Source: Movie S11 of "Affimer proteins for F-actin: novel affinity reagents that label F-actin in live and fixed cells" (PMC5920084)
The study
The authors test Affimers, small synthetic non-antibody binding proteins selected against F-actin, as possible labels for the actin cytoskeleton in live and fixed cells, and compare them with existing probes such as Lifeact and F-tractin.

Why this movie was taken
It is the example recording for FRAP (fluorescence recovery after photobleaching) experiments on actin itself. A live COS-7 cell expresses mCherry-actin (mCherry fused to beta-actin), shown in greyscale; it labels both monomeric and filamentous actin. The red circle marks the region bleached with the laser (80% power, 80 cycles; stated diameter 2 µm). Such recordings were made with and without eGFP-Affimers or eGFP-Lifeact; which condition this cell belongs to is not stated. Zeiss 880 LSM confocal, 37 °C. Single panel, 38 frames; the printed clock (top left) runs from 0 to 36.988, read as seconds, so about 1 s per frame. The exact moment of bleaching is not stated. Scale bar (top right) 2 µm.

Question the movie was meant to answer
How does mCherry-actin fluorescence in the circled region change over time around bleaching?

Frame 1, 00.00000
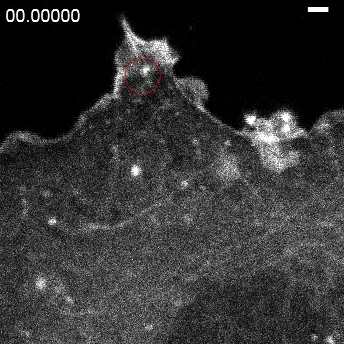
The edge of this COS-7 cell runs on actin turnover: monomers add to filament barbed ends, mostly near the membrane, while older filaments are severed and disassembled, returning subunits to a diffusing pool. mCherry-actin joins both pools, so brightness reports total local actin, not filaments alone. The cell has concentrated actin in a pointed protrusion with a ruffle-like tip and a thin spike, in a rounded lobe on its flank, and in a dense, knobbly cluster farther along the margin, probably ruffles or folded membrane. A thin cortical rim links them. Behind it, the fainter, diffuse signal probably combines monomer with fine meshwork, crossed by a weak curved bundle and dotted with actin-rich puncta.

Bleaching will destroy mCherry fluorescence without removing the actin. Any return must come from unbleached actin arriving: in other cells, monomer diffuses across a few micrometres within about a second or so, whereas filament-bound actin is replaced over seconds to minutes by turnover or flow.

The circled area lies just behind the protrusion's tip and still holds a bright punctum on a mottled, dimmer background. That background is about one and a half times as bright as the cytoplasm just behind, which carries only about half the signal of the deeper cell body, probably because the cell is thin there. The target therefore appears unbleached, with a mixture of filament-rich and diffuse actin.

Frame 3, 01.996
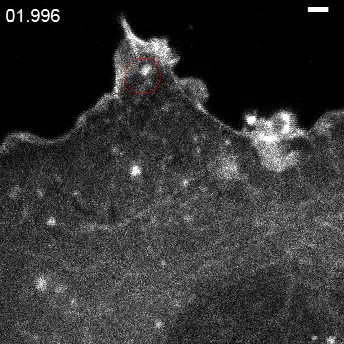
The cell is still in its pre-bleach baseline: the circled region keeps its bright punctum and mottled surroundings, with average mCherry-actin varying by only about 5% and no sustained loss. There is no recovery to interpret yet.

The larger actin structures also hold steady. The knobbly cluster keeps its bright spots beside a darker centre, with only slight flicker, so its folds are stable over two seconds. The curved bundle dips a little, no more than it varies elsewhere in such noisy frames, so there is no sign of disassembly.

Smaller structures do move. Some inland puncta shift by roughly half to one micrometre in two seconds, while the brightest one stays put. Such speeds would suit actin on moving vesicles, whereas the stationary punctum may be anchored.

The protrusion and cortical rim barely move, so local shape change should confound the early FRAP readout little. Steady brightness does not mean static filaments: balanced assembly and disassembly would look the same.

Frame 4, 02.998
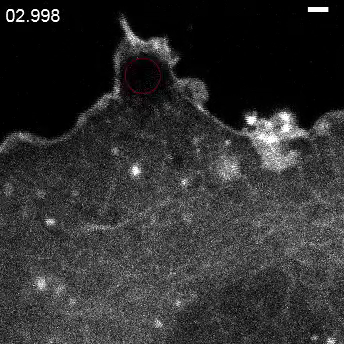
The laser has now destroyed nearly all the mCherry fluorescence in the circled region: about 4% of the earlier signal remains, and punctum and diffuse background are both nearly as dark as outside the cell. Filament-bound and freely diffusing actin were therefore both bleached. The actin is presumably still there, since the spike, ruffled tip and protrusion outline keep their shape.

Dimming extends past the circle: the rim on the far side from the lobe and the already faint cytoplasm just behind lose about half their signal, the ruffled tip about a third, and the lobe little. Mobile actin probably passed through the beam during the repeated bleaching scans and spread out dark, though stray laser light could add to this halo. Because the protrusion is narrow, its remaining unbleached monomer may be scarce, so refilling would depend largely on the cell body, where mCherry-actin brightness holds.

This first dark frame sets the baseline for recovery. The curved bundle and ruffle cluster are unchanged, as expected for structures outside the bleached zone.

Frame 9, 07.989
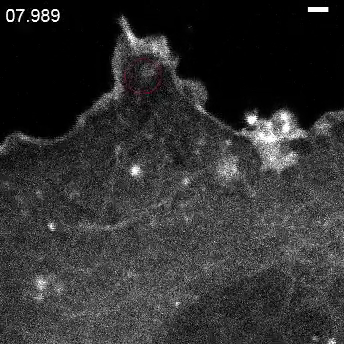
Unbleached actin is now refilling the dark zone, in two overlapping ways. Within about a second of the dark frame, roughly a quarter of the lost mCherry-actin returned across the circle as a nearly even haze, probably monomer diffusing in; in bleached lamellipodia of B16-F1 cells the monomer pool likewise refilled within the first 6 s (PMC2652108). The haze was already slightly denser at the old punctum's site, and by 5 s actin there was nearly twice as bright as around it. Diffusion alone should smooth the signal, so this suggests that surviving bleached filaments there are taking up fresh subunits, although a locally thicker fold would also collect more monomer. By 8 s the brightest patch sits about 0.6 µm to the side, still in the half nearer the tip, as if the site is being rebuilt rather than simply refilled.

The protrusion's tip and the rim on the side away from the lobe regain part of their loss, mostly within a few seconds, and that rim edges outward, which fits barbed ends at the membrane taking up fresh subunits. The circle has reached about half its pre-bleach level. The cytoplasm just behind has regained about three quarters of its own faint baseline, and beyond 5 µm from the circle's centre nearly all. The spike and rounded lobe barely change, so large-scale movement cannot explain the return.

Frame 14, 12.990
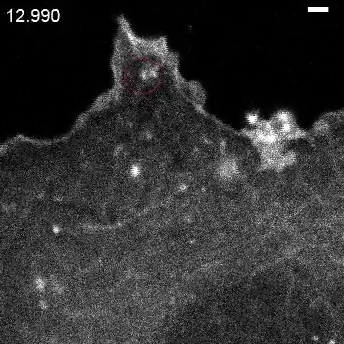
The cell is now rebuilding an actin-rich structure inside the bleached area. The fuzzy patch brightens steadily over five seconds, regains the mCherry-actin level that spot had before bleaching, and resolves into a compact, two-lobed focus with lobes about 1 µm apart. The half of the circle away from it recovers more slowly, to only about 55% of its earlier level. Diffusing monomer would spread evenly, so this strengthens the case for fluorescent subunits being captured into filaments at a local assembly site, probably a branched network. The patch grows in place rather than sliding in from the side, although a ruffle or vesicle rising into focus remains possible. Recovery is therefore uneven, and the circle's average, now about 80% of baseline, blends this growing focus with the slower surroundings.

The protrusion is also remodelling: its margin thickens between tip and lobe as the lobe shrinks slightly, so local movement may now contribute to the signal.

Inland, one punctum drifts about 0.7 µm and ends with a darker centre, which would suit an actin-coated vesicle, though noise makes that tentative. The brightest punctum still holds its place, consistent with anchoring.

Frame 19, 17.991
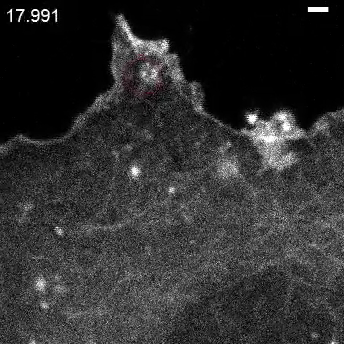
The cell appears to be reshaping the recovering actin focus into a ring while the circle as a whole regains its pre-bleach mCherry-actin, about 15 s after bleaching. Half of that return came within about 5 s. The average hides an uneven result: the focus now exceeds what that spot held before, whereas the far half of the circle is still at only about 60%. New assembly or remodelling has therefore added actin in one place while exchange lags in another, so full recovery of the average does not mean that every filament was replaced.

From about 16 s the two-lobed patch surrounds a small darker centre, which deepens in successive frames. This favours filaments assembling around membrane, probably a closing ruffle cup or an actin-coated vesicle, over simple refilling of the old punctum, although a cluster of separate foci or a fold tilting through focus could look similar. Overall brightening is slowing, so capture of fresh subunits may be approaching balance with loss.

The cytoplasm just behind the ring is back to about 85% of its faint baseline, and farther back it has essentially recovered; its dimness was there before bleaching.

At the margin, the flank lobe flattens while the edge just above it bulges slightly and the concave tip brightens, suggesting that protrusive assembly is shifting toward the tip. Inland, one punctum stays nearly still, jumps roughly 0.8 µm within a second, then pauses again, which would suit motor-driven vesicle transport better than steady actin flow.

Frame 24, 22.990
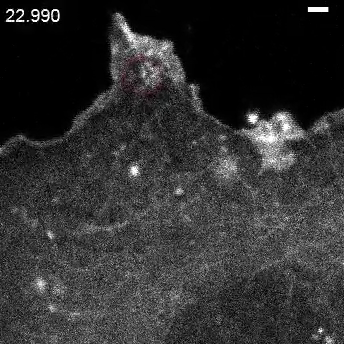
The protrusion is pushing its tip outward, probably through branched filament growth at the membrane. The concave margin between spike and ruffled tip fills in and advances about half a micrometre in five seconds, a plausible lamellipodial speed. Features in the tip meshwork meanwhile slip rearward by a few tenths of a micrometre, which suggests slow retrograde flow behind the growing edge. The notch on the flank also closes, giving a broader, smoother, actin-rich sheet, while the lower flank lobe keeps thinning, supporting the shift of protrusive activity toward the tip.

In the bleached circle, average mCherry-actin now holds at its pre-bleach level, so gain and loss are about balanced. The small darker centre persists, but the actin around it spreads rearward into a broader, mottled patch that nearly joins the tip meshwork. Spreading weakens the idea of a closing cup or vesicle; a reshaping ruffle or filament mesh now fits better. The half away from the patch reaches about three quarters of its baseline, so the actin there is still being exchanged while the patch remodels.

Inland, one punctum jumps about 0.8 µm near the end of the curved bundle, then pauses, while another travels about 1 µm toward the cell's side before slowing and turning, again suggesting stop-and-go vesicle transport.

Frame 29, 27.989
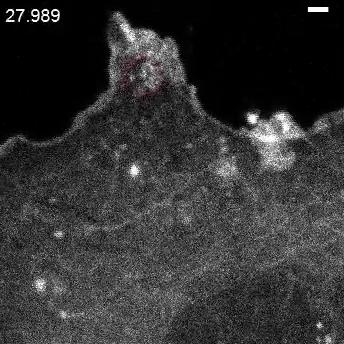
The protrusion keeps pushing outward, now unevenly. The margin beside the spike bulges a further 0.7 µm or so, while a shallow notch separates it from a second bulge, so branched assembly is probably stronger in some stretches of membrane than others. The lower flank lobe has almost flattened into the thin rim, supporting the shift of protrusive activity toward the tip.

In the bleached circle, the mottled patch persists around its darker centre while total mCherry-actin stays close to its pre-bleach level. The actin is being redistributed: the dimmer half gains a faint speckle and rises to about nine tenths of its baseline, and the patch's rear border creeps away from the tip, by growth or by rearward flow. That fits continuing filament exchange and remodelling at nearly constant content. The cytoplasm just behind, always faint, is at about nine tenths of its own baseline, so little bleached actin can remain there.

Inland, one punctum pauses, jumps nearly 2 µm in a second, then fades, probably leaving focus or losing its actin. Another waits before hopping over 1 µm toward a faint linear structure. Such speeds fit motor-driven vesicles better than actin flow, although no motor or vesicle is labelled here.

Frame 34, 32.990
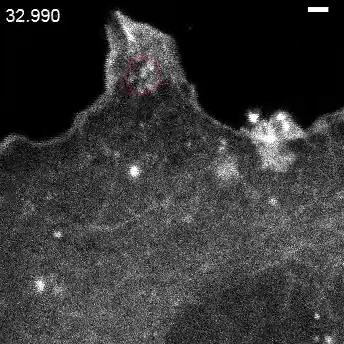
The protrusion is evening out its leading edge: the notch between the two bulges beside the spike fills with mCherry-actin, leaving a nearly straight, smooth margin. Assembly has probably caught up where membrane lagged, although tension could also straighten it. The opposite flank now thickens and pushes out by roughly half a micrometre, so growth is broadening the protrusion as well as extending it.

In the bleached circle, the patch coarsens into a few brighter clumps separated by dark gaps, and its rear half now holds about one and a half times its pre-bleach actin. The circle's average rises by about 14%, but the distant cell body brightens by about 7% in the same five seconds, so a small focus shift probably supplies part of the gain and local actin accumulation the rest. Either way this is remodelling beyond recovery, since the average had already returned to baseline. The cytoplasm just behind is as faint as it was before bleaching, so it is simply thinner or poorer in actin.

Near the ruffle cluster, a punctum appears beside the fuzzy inland focus, travels about 2.5 µm inward over two seconds, then stops, again fitting vesicle transport. The brightest punctum and curved bundle persist.

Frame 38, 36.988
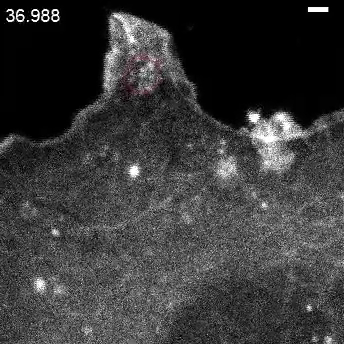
The protrusion is rounding off its tip: the sheet fills the cleft beside the spike, so the spike becomes more a rib within the sheet than a free projection. The opposite corner of the tip draws back by about half a micrometre while the edge between it and the spike still advances, so assembly no longer outpaces retraction along the whole edge.

In the bleached circle, the clumps soften into a finer mottling with no net gain, although the cell body brightens a further 8% or so, probably from a small focus shift. Scaled to that cell-wide change, the circle's mCherry-actin is at its pre-bleach level and has been roughly steady since about 17 s, so the movie ends on a plateau rather than a slow recovery. The cell replaced the local actin first quickly, probably by diffusion, then by filament exchange and remodelling within about 15 s of bleaching, but in a new arrangement: more in the rear of the circle, and no sharp punctum. The cytoplasm just behind remains faint, as it was at the start.

The punctum that stopped near the ruffle cluster creeps about 1 µm, then pauses beside a faint linear structure, perhaps a vesicle docking there.

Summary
At this COS-7 margin, actin subunits cycle between diffusing monomer and filaments, and mCherry-actin reports both. From 0 to 2 s the cell holds a steady baseline, with a bright punctum in the target behind a protrusion's tip. By 2.998 s bleaching has darkened both pools there, and neighbouring actin dims too. About a quarter of the signal returns within a second, probably monomer diffusing in. Actin then concentrates at the old punctum site and, by 8–13 s, in a growing focus beside it, suggesting local filament assembly. From about 16 s the focus surrounds a darker centre, still visible near 30 s, while the patch broadens into mottled mesh. The circle's average is back at baseline by about 17 s.

Meanwhile the protrusion remodels. Its flank lobe flattens, and from about 18 s the tip fills and advances beside the spike, probably by branched assembly at the membrane, while tip meshwork slips slowly rearward. By 37 s the spike is a rib within a broader sheet, while one tip corner has retracted. The ruffle cluster and brightest inland punctum largely persist, as other puncta hop and pause.

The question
Circled mCherry-actin is steady to 1.996 s, falls to about 4% at 2.998 s, and regains about 24% by 4 s, 50% by 8 s, 80% by 13 s and 97% by 18 s; half-recovery takes about 5 s. It then holds level until about 28 s. A later rise to about 115% is matched mainly by brightening of the whole cell, probably a small focus shift, so scaled to the cell body it stays near 100%.

The movie therefore shows fast, essentially complete recovery of the average, but not a clean turnover rate or mobile fraction. The new focus overshoots by over a quarter at 18 s while the far half of the circle is near 60%, and the sharp punctum does not return, so remodelling adds actin to the curve. The quarter returning first resembles the monomer share reported in B16-F1 lamellipodia, where filament to monomer is about 3.2 to 1 (PMC2652108), though bleaching scans, thickness and fast filament exchange also affect it. The faint cytoplasm behind the circle was faint from the start and also recovered nearly fully. The drawn circle spans about 3.5 µm against the scale bar, not 2 µm, which would affect any diffusion estimate.

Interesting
Actin first regrows on the bleached punctum's site, then about 0.6 µm to its side, and keeps a dark-centred form for over ten seconds. This could mark a persistent assembly site, a ruffle cup or an adhesion-related structure. Regrowth is clear (high confidence); its identity is uncertain (low). Test with membrane, Arp3 and vinculin markers, z-stacks and the Arp2/3 inhibitor CK-666.

The sheet fills in beside the spike after bleaching. Branched assembly may be converting a filopodium-like spike into a lamellipodial rib, or laser exposure may provoke protrusion. The shape change is certain; the cause is not (moderate for branched assembly, low for the laser). Compare unbleached and mock-bleached protrusions, with and without CK-666, and image fascin.

Some inland puncta hop 1–2 µm within seconds while the brightest stays put. These may be motor-driven vesicles and an anchored structure (moderate for transport, low for anchoring). Test with faster imaging, endosome and microtubule markers, nocodazole, and TIRF for the stationary punctum.

